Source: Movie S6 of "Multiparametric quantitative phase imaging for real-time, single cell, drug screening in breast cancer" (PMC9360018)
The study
The authors use quantitative phase imaging (QPI), a label-free method that measures the phase shift of light passing through a cell and converts it to cell mass, to follow how cultured breast cancer lines (MCF-7, BT-474, MDA-MB-231) respond to single drugs over 72 h.

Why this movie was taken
It shows one cluster of MCF-7 human breast cancer cells treated only with DMSO, the drug solvent, as a control for drug-treated cells. There is no stain or fluorescent marker. Colour shows mass per area, from 0 (dark blue) to 1.5 pg/µm² (dark red), as on the colour bar. The green line is the boundary drawn by automatic segmentation. Single panel, 10x objective, in an incubator at 37 °C; each location was imaged every 20 min. The printed clock runs from 00 h to 44 h in the usable frames. Scale bar 20 µm.

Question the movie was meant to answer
What do the mass and appearance of an MCF-7 cluster do over time in solvent without drug?

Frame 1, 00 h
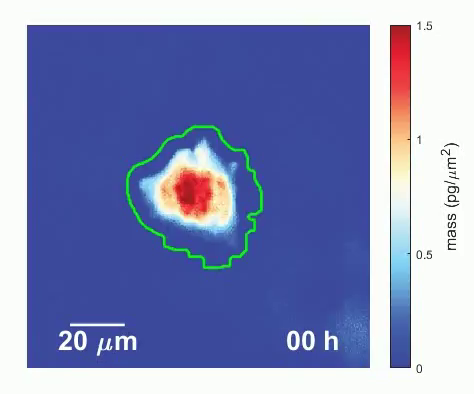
This MCF-7 cluster is a small island of oestrogen-receptor-positive, epithelial-type breast cancer cells, attached to the dish and alive in solvent alone as far as one frame can show. MCF-7 cells are known to hold together through E-cadherin junctions anchored to actin, and to spread by pushing actin-driven protrusions over the substrate. With nutrients and growth signals, they make protein, lipid and nucleic acid faster than they break them down, so they gain dry mass and then share it between daughters at division. QPI measures that dry mass, and each pixel combines how thick the cell is with how concentrated its contents are. The DMSO control asks how much growth, division and shape change occur without drug.

At 00 h the island is compact, about 35–40 µm across. Its centre carries roughly 1.2–1.5 pg/µm², probably where nuclei and the surrounding cytoplasm pile up tallest. Mass falls to about 0.5–0.7 pg/µm² in thin, pointed margins, which suggests the cells are adhered and partly spread. No internal borders are resolved, so this could be one large cell or a few tightly packed ones. The segmentation boundary includes cell-free surroundings, so its area overstates cell spreading.

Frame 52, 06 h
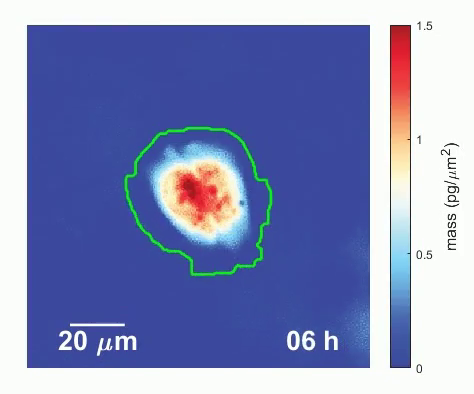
The MCF-7 island spends these six hours growing and probing its surroundings while staying in place. Short protrusions appear on different sides and are gone or replaced within about an hour, often within one 20 min interval, and by 06 h the edge is a smoother, thin skirt around an oval body. This turnover probably reflects actin-driven protrusion followed by weak adhesion and myosin-driven retraction. Some tips reach about 0.7–0.9 pg/µm², and one at 04 h briefly more than 1, thick for a flat lamellipodium, so they may be upfolded ruffles or blebs. Blebbing can accompany cell death, but these come and go while the body stays intact and attached.

Inside, the dense core loosens into patches, splits briefly into two lobes at 02 h, then merges again. That could be two nuclei or cells shifting past each other, but without visible mitotic rounding or separation it does not show a division. Summing mass per area over the island gives about 0.73 ng at 00 h and 0.88–0.91 ng at 06 h, roughly 20% more. Flattening alone would leave that total unchanged, so the island is building dry mass.

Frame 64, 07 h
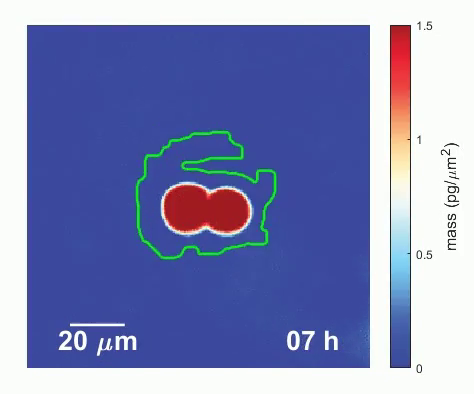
The MCF-7 island now shows itself to be two cells, and both round up, probably as they enter mitosis almost together. A groove first sharpens between them while they are still spread. One cell then draws into a dense, rounded mass while its neighbour stays flat, and by the current frame both are spheres about 17 µm across, still touching. The second cell follows within roughly one imaging interval, so the pair may be sisters still in step.

In other cells, Cdk1 triggers adhesion disassembly and RhoA–myosin tension in the cortex, while osmotic pressure swells the cell, making room for the spindle. Projected area falls by about half as density exceeds the 1.5 pg/µm² ceiling, which fits mass stacking taller rather than sudden growth.

One cell caught in cytokinesis would also look like a dumbbell, but the earlier groove and staggered rounding argue against it. Detachment or death remains possible until they divide or respread.

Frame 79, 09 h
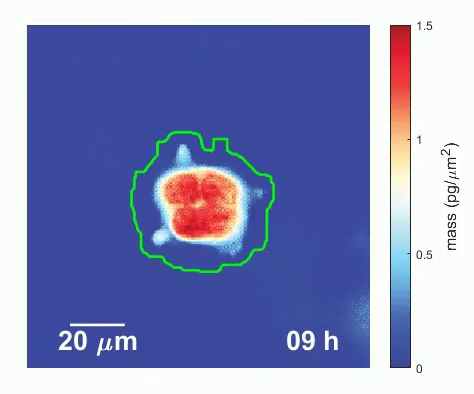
The two rounded MCF-7 cells leave mitosis: one clearly divides, the other probably does too, and their progeny settle back onto the dish as one island. By 08 h, one sphere has pinched into two lobes across the line joining the pair, as expected for cytokinesis, where an actomyosin ring cuts between separated chromosome sets. Its neighbour is still round then, so it lags slightly. Its own furrow is not caught cleanly, but grooves at 09 h divide the island into three or four lobes, consistent with up to four daughters.

Respreading follows within an hour. The island flattens from above 1.5 to about 1.1–1.4 pg/µm² while widening, with one lower region thinning last, so mass is redistributed rather than lost. Falling Cdk1 activity probably relaxes the cortex and lets adhesions rebuild. Short-lived protrusions at the corners probably probe for attachment, though some may be blebs. This recovery argues against the death or detachment considered earlier, and the daughters stay packed together, probably through E-cadherin.

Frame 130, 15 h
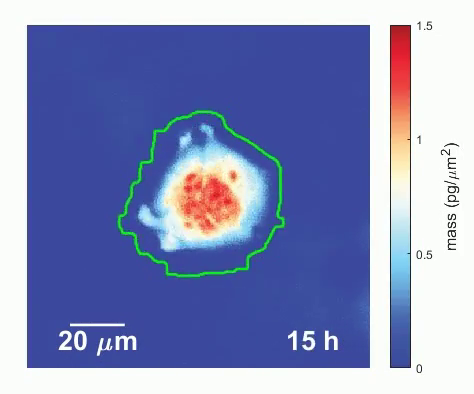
The daughters are settling into interphase as one spreading island, and no cell rounds up again. Spreading is slower than the first hour after division suggested: the island stays thick and blocky until about 11 h, then steadily thins. Its main body widens from roughly 34 to 40 µm while the densest region shrinks, leaving a broad skirt near 0.5–0.7 pg/µm². The cells are probably rebuilding adhesions and extending actin-rich margins, drawing cytoplasm outward. Most of this is redistribution: total mass summed over the island stays near 1.05–1.1 ng from about 11 to 14 h, so net growth is slow here.

At 10 h, lobes still meet around a thinner centre, which supports four daughters without proving it. Those grooves blur, probably as cell contacts tighten or cells overlap, but curved seams reappear at 14 h and mark off at least three rounded compartments. Dense spots 2–3 µm wide stand out as the core thins; they may be nucleoli rebuilt for ribosome production, which label-free phase imaging does resolve in MCF-7 (PMC11169520), though lipid droplets or vesicle clusters would look similar.

Protrusions keep returning around the corners, changing shape rather than pulling the island away, so cohesion still outweighs migration.

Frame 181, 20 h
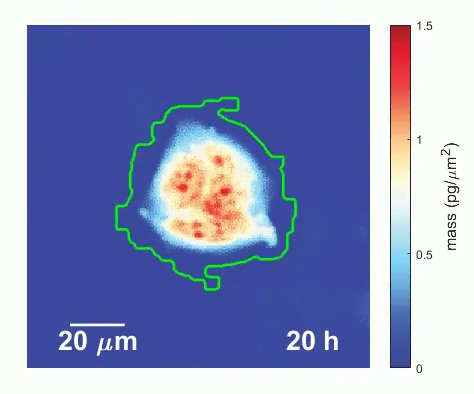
The daughters are rearranging from a piled-up mound into a flatter, side-by-side island, so their separate territories become visible again. The core is still crowded at 16 h, briefly nearing 1.5 pg/µm², then thins mainly between 17 and 18 h. Just before 18 h the lower edge bunches into a dense bar near 1.4 pg/µm² and relaxes again within one imaging interval, probably a brief contraction. From 18 h, thinner seams near 0.8 pg/µm² divide the island into at least three persistent compartments: upper left, right and lower. These could be cells or nuclei separated by thinner cytoplasm. A fourth daughter remains possible but unresolved, and the earlier loss of clear grooves now looks more like overlap.

Dense spots recur within each compartment, and the isolated upper-right one remains recognisable for the whole interval. That strengthens the nucleolus reading over transient vesicles, though lipid droplets remain possible.

The region above about 0.8 pg/µm² widens from roughly 29 to 35 µm as its peaks soften. Total mass rises from about 1.1 to 1.35 ng, so growth has picked up and accompanies the spreading. Corner protrusions still turn over without drawing any cell away.

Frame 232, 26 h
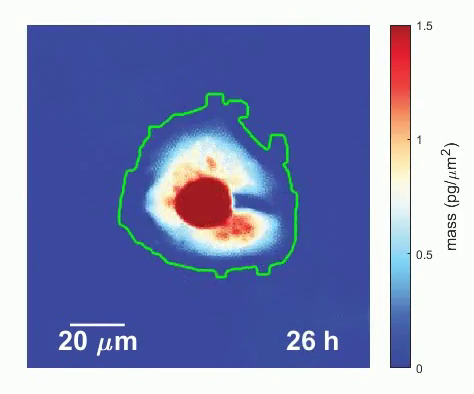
One cell in the island rounds up abruptly while its neighbours stay spread, most likely entering mitosis about 18 h after the earlier divisions. Between 25 and 26 h it becomes a dense sphere about 20 µm across, above the 1.5 pg/µm² ceiling. Density rises first in the right-hand compartment, and a cell-free cleft opens on its outer side, so the right-hand cell is the likely source and its margin probably withdrew as adhesions dismantled and cortical tension rose. It stays wedged against flat neighbours, as epithelial cells often retain cell–cell contacts through mitosis. Since only one rounds, the daughters are no longer in step. Eighteen hours is at the short end for cultured cells, most of which take longer (PMC3180452), so rounding before death remains possible until it divides.

Before that, four territories could be told apart by 23–25 h: left, right, lower, and a thin upper one holding the isolated spot, the expected number if both first cells divided. The lower one thickened and relaxed repeatedly, at about 20, 22, 23 and 24 h, each time within roughly an hour, which looks like pulsed contraction rather than mitotic rounding. The upper spot survives in its flat cell, fitting an interphase nucleolus, since nucleoli disassemble in mitosis. Total mass reached about 1.5–1.6 ng, so growth continued.

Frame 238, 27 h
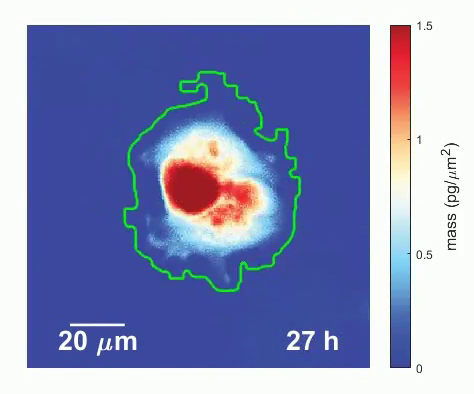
The rounded MCF-7 cell divides, which settles the earlier doubt about death and confirms a cycle of roughly 18 h if it descends from the 07–08 h divisions. Within one imaging interval it becomes two dense lobes joined by a narrow neck, as expected when the actomyosin ring constricts between separated chromosomes. The division axis runs across the island, so the right-hand daughter lands in the space of the former cleft and the island closes up.

By 27 h the right side has dropped from above 1.5 to about 1.1–1.3 pg/µm², probably because that daughter is respreading as its cortex softens and adhesions rebuild. The left body stays above the ceiling. At about 19 µm it is broader than either lobe was (15–17 µm) and nearly as large as the mother, and the thin margin that lay outside it is gone. A slower sister is unlikely to gain that size, so the left-hand cell is more likely rounding for mitosis over or beside that sister; a second furrow would decide. Faint wisps below may be retraction fibres or small protrusions. The upper cell remains flat with its dense spot, so it stays in interphase.

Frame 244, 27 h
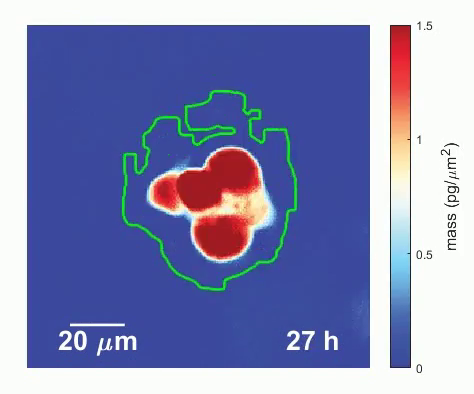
Two more cells, the flat upper and lower members of the island, round up almost together, most likely entering mitosis as a closely timed pair. Both were still spread at about 0.8–1.1 pg/µm² one imaging interval earlier; each is now a sphere about 20 µm across, above the ceiling. Cortical tension and loss of adhesion probably pulled in their margins, so the island's footprint shrinks while the cells stay in contact. The right-hand cell remains flatter.

Just before this, the dense left body became a notched doublet with three flat territories around it. The notch fits the second furrow awaited earlier, though the lobes were unequal and two overlapping cells could look alike. The left lobe is now about 1.2–1.4 pg/µm², perhaps a daughter starting to thin. At least five bodies are now visible, which strengthens the case for four daughters from the first divisions.

Collective detachment or death could also round neighbours together; furrows and respreading would exclude it.

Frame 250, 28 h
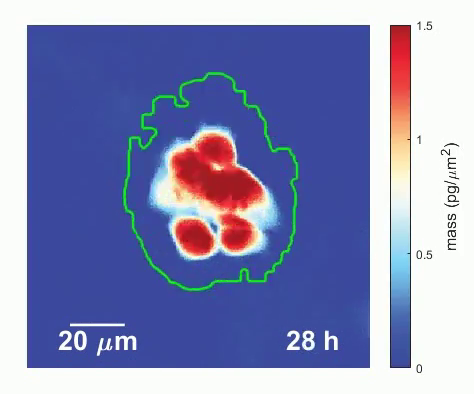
Both newly rounded MCF-7 cells divide, almost in step, which rules out shared death or detachment. Within one imaging interval the lower sphere becomes two similar-sized lobes joined by a thinner bridge, and the upper sphere's place is taken by an oval lobe above and another to the right, separated by a deep cleft. Two intervals at most separate the spread state from furrowing, so this mitosis is quick.

By the current frame the daughters are already exiting mitosis. Their sharp, round edges give way to thin skirts near 0.5–0.8 pg/µm², and much of the dense mass drops below the 1.5 pg/µm² ceiling, probably as cortical tension falls and adhesions rebuild. The lower right daughter flattens ahead of its sister and touches the main island, while a small gap opens between the two sisters.

The dense left-central body also thins and spreads without a clear new furrow, so its division remains uncertain. At least six bodies are now likely; overlap prevents an exact count.

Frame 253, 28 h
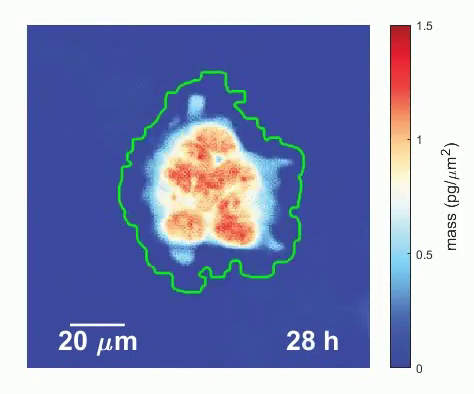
The daughters spread together and close ranks, so the island returns to a cohesive sheet within about one imaging interval. Their densest regions fall from at or above the 1.5 pg/µm² ceiling to about 1.0–1.2. The main body's span hardly changes, but the clefts and the gap between the lower sisters fill in, and a broad, thin skirt forms on the right. With nothing above the ceiling now, the island totals about 1.7 ng, no less than the 1.5–1.6 ng before the cells rounded, so mass is redistributed rather than lost.

Falling cortical tension probably lets the cells flatten while cadherin contacts rebuild. The skirt is drawn into two points with a concave edge between them, as expected when a contractile margin hangs between adhesions. Blunt protrusions above and below may be blebs or ruffles.

Thinner seams separate five or six compartments, supporting the earlier count, and a small pit remains where the upper cleft has not fully closed. No cell is still round, and the left-central division stays unresolved.

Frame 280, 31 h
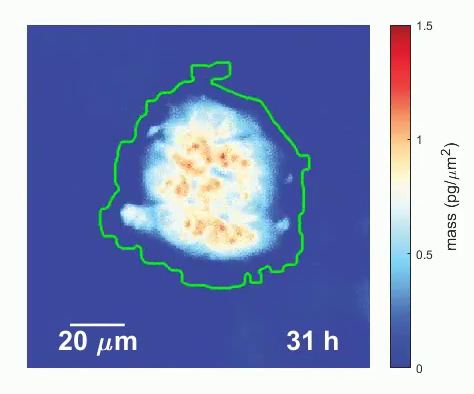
The daughters flatten into a broader, side-by-side island as they settle into interphase, and none rounds up again. Much of the body thins from about 1.0–1.2 to 0.7–0.9 pg/µm² by 30 h, while the island lengthens from roughly 48 to 58 µm, mainly because the upper cells advance their margin. Total mass holds near 1.7 ng, so this is redistribution with little net growth, probably through actin-driven spreading and new adhesions. It is quicker than after the first divisions, when the core stayed crowded for about nine hours.

Cells fill the upper pit and the concave right margin by 29 h, as expected when contacts tighten. An elongated dense bar in the upper region at 29 h disperses by 30 h without a furrow, so it is probably a passing contraction or overlap.

Small dense spots now stand out within several compartments, consistent with nucleoli rebuilt after mitosis. Thin seams suggest at least six cells, perhaps eight, but the left-central division remains unproven. Blunt protrusions at the lower corners come and go without pulling any cell away.

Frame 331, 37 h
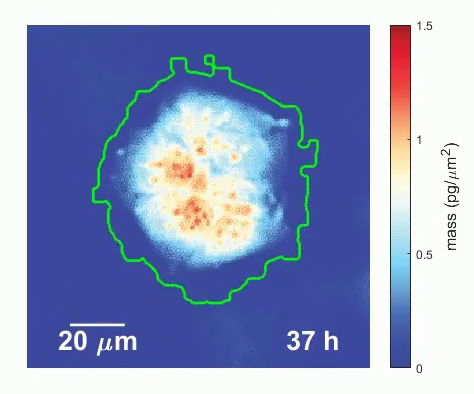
The island stays in interphase, and its cells contract, slide and respread against one another without dividing, roughly 3–9 h after the last divisions. By 32 h the upper cells thin to about 0.6–0.7 pg/µm² while a diagonal ridge lower down thickens to about 1.2–1.3. The ridge splits into parallel bands and by 34 h is concentrated in a middle-left bar. That bar levels out within one 20 min imaging interval, returns more weakly as two bars in the next, and fades by about 35–36 h before partial thickening. No cell becomes a sphere or furrows. Pulses this fast cannot be growth; actomyosin contraction or overlap between neighbours probably piles up the mass, although small focus changes may add to the flicker.

Spreading continues beneath this: the main body's area rises by about 13%, from roughly 1960 to 2210 µm², with the left margin advancing about 5 µm. Total mass rises by a similar fraction, from about 1.7 to 1.95 ng, so growth rather than thinning alone accounts for the larger footprint. The blunt lower-left protrusion is withdrawn by 32 h, while a seam from the left margin at 34–36 h probably marks a cell border.

Up to about ten dense spots crowd the lower right compartment, many for one or two nuclei, so some are probably lipid droplets or vesicles rather than nucleoli.

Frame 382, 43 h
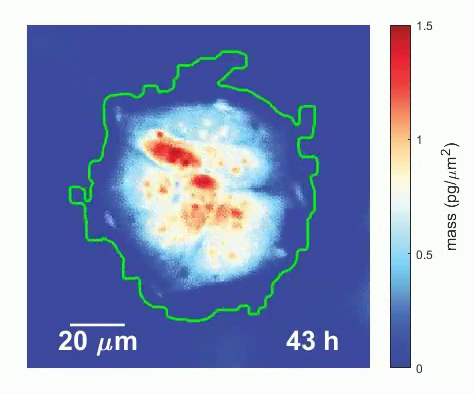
The island stays in interphase, 9–15 h after its last divisions, and its cells sort into distinct territories without dividing. One upper-left cell, or part of one, thickens from a small dense spot at 38 h into a dense ellipse behind a thin cleft by 39 h. Its densest part lengthens from roughly 10 to 18 µm, dips briefly at 39 and 42 h, and ends near 1.3–1.5 pg/µm². Lasting over four hours without rounding or furrowing, it is not mitosis itself, which took under an hour here. A small dense bud appears on its outer side at 42 h and shrinks, perhaps a bleb. Neighbours are probably squeezing it upright, though early extrusion or stress is possible; no fragmentation is seen.

The broad mass beneath it thins by 41 h, leaving a compact central body that persists, perhaps an overlap.

Seams now divide the island into about seven or eight cells, many with two or three dense spots, which favours nucleoli. The crowded lower-right compartment resolves into at least two cells, weakening my earlier droplet argument. A notch opens between the right-hand cells. The main body broadens from about 49 to 56 µm and its area rises about 11%, while total mass climbs from about 1.95 to 2.15 ng, so growth and spreading accompany the rearrangement.

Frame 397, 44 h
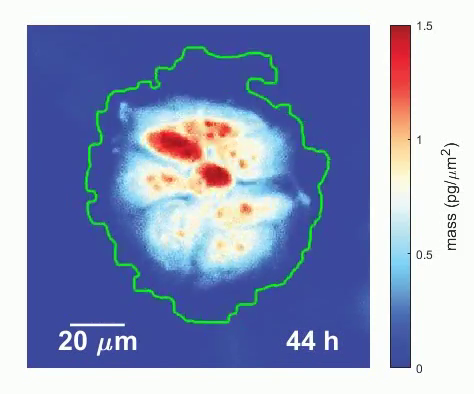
The MCF-7 cells stay in interphase and sort further into a rosette, each holding its own sector while two compact bodies stand tall among them. The thick mass below the centre fluctuates, then thins, and the lower cells part along deepening clefts as the right-hand one draws into a narrow finger. The main body broadens from about 56 to 62 µm, so contact remodelling and local actomyosin contraction probably combine with continued spreading. Total mass ends near 2.3–2.4 ng, a rise faster than before, so part of that last step may be measuring scatter.

The central body grows from about 9 to 12 µm long and reaches roughly 1.5 pg/µm², so it now looks more like a squeezed, upright cell than the overlap I suggested. It is smaller than the mitotic spheres and shows no furrow; early extrusion, stress or slow rounding remain possible. The dense ellipse beside it persists and thickens, with a small bud again coming and going on its outer side. The upper cell thickens too, its spots clustering near 1.2–1.4.

About eight territories are visible, supporting division of all four first-generation daughters. In solvent alone, this lineage has grown about threefold in mass, divided, respread and stayed cohesive, with no clear death.

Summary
MCF-7 cells build dry mass while spread and attached, round up to divide, then respread while keeping contact with their neighbours. Here the island first grew by about 20% and probed its surroundings with short-lived protrusions (00–06 h), then proved to be two cells that rounded nearly together at 07 h. One clearly divided by 08–09 h and the other probably did. Their daughters stayed crowded as a mound, then flattened into visible territories, at least three by 18–20 h and four by 23–25 h. A second round began between 25 and 26 h: one cell rounded and divided by 27 h, two more followed at 27–28 h, and a fourth division is inferred from a left-hand cell that rounded at about 27 h and from the later count. Rounding probably reflects cortical tension and adhesion loss, and respreading their reversal. From 28 to 44 h no cell divided. Contractile pulses, some lasting only 20 min, piled mass up and released it, and the cells sorted into about eight sectors, probably through remodelling of actomyosin and cadherin contacts, which are not labelled here.

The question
In solvent without drug, the MCF-7 cluster grows, divides about twice and stays cohesive, with no clear death. From 00 to 44 h its footprint increases about fourfold (roughly 840 to 3400 µm²) and its total mass about threefold (0.73 to 2.3–2.4 ng, a doubling time near 26 h). Both figures were read back from the colour scale, with about 5% scatter and underestimates whenever mitotic cells exceed the ceiling. Growth was slow at 11–14 h and 28–31 h, while cells settled after division. Mass per cell before division fell from about 0.45 ng (two cells) to 0.39 ng (four), so these cells divided somewhat faster than they doubled their mass. Other untreated MCF-7 clusters also grew exponentially until their mass had risen about fourfold (PMC3928317). Frames at 07–09 h and 26–28 h show division, 31 h respreading, and 00 versus 44 h net growth. The paper's whole-field control (Movie S3) shows this same island among others that also grow and divide, but most of those are flatter, so its density is not typical. One cluster cannot show solvent harmlessness or a drug difference.

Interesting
1. The first pair rounded about one imaging interval apart, and the next generation within roughly two hours, about 18–20 h later. Movie S3 follows the island further and shows another wave of rounding at about 45–48 h. Shared cycle timing may be inherited: in a colon cancer line, cycle times correlated at 0.73 between sisters and 0.34 between cousins (PMC6299096). Near-synchrony is fairly certain; inheritance is a guess. Lineage tracking with a FUCCI reporter, comparing sisters with unrelated neighbours, would test it.

2. By 44 h two cells or bodies are compact and near 1.5 pg/µm² among flat neighbours, one of them dense for most of the time since about 38–39 h. In Movie S3 the ellipse thickens and, with the neighbouring upper cell, becomes a body above the ceiling by 45 h, from which two spheres emerge within an hour, while the central body shrinks. That favours cells squeezed upright before mitosis over death, but they cannot be followed individually. Membrane, caspase and DNA reporters, or confocal height, would separate these.

3. Dense 2–3 µm spots recur in interphase cells, often two or three per territory at 44 h. Nucleoli are likely, since label-free holography confirmed by fluorescence shows prominent nucleoli in MCF-7 (PMC11169520); lipid droplets remain possible. Fibrillarin or nucleolin labelling beside a lipid dye would decide, and could make QPI a label-free readout of nucleoli here.

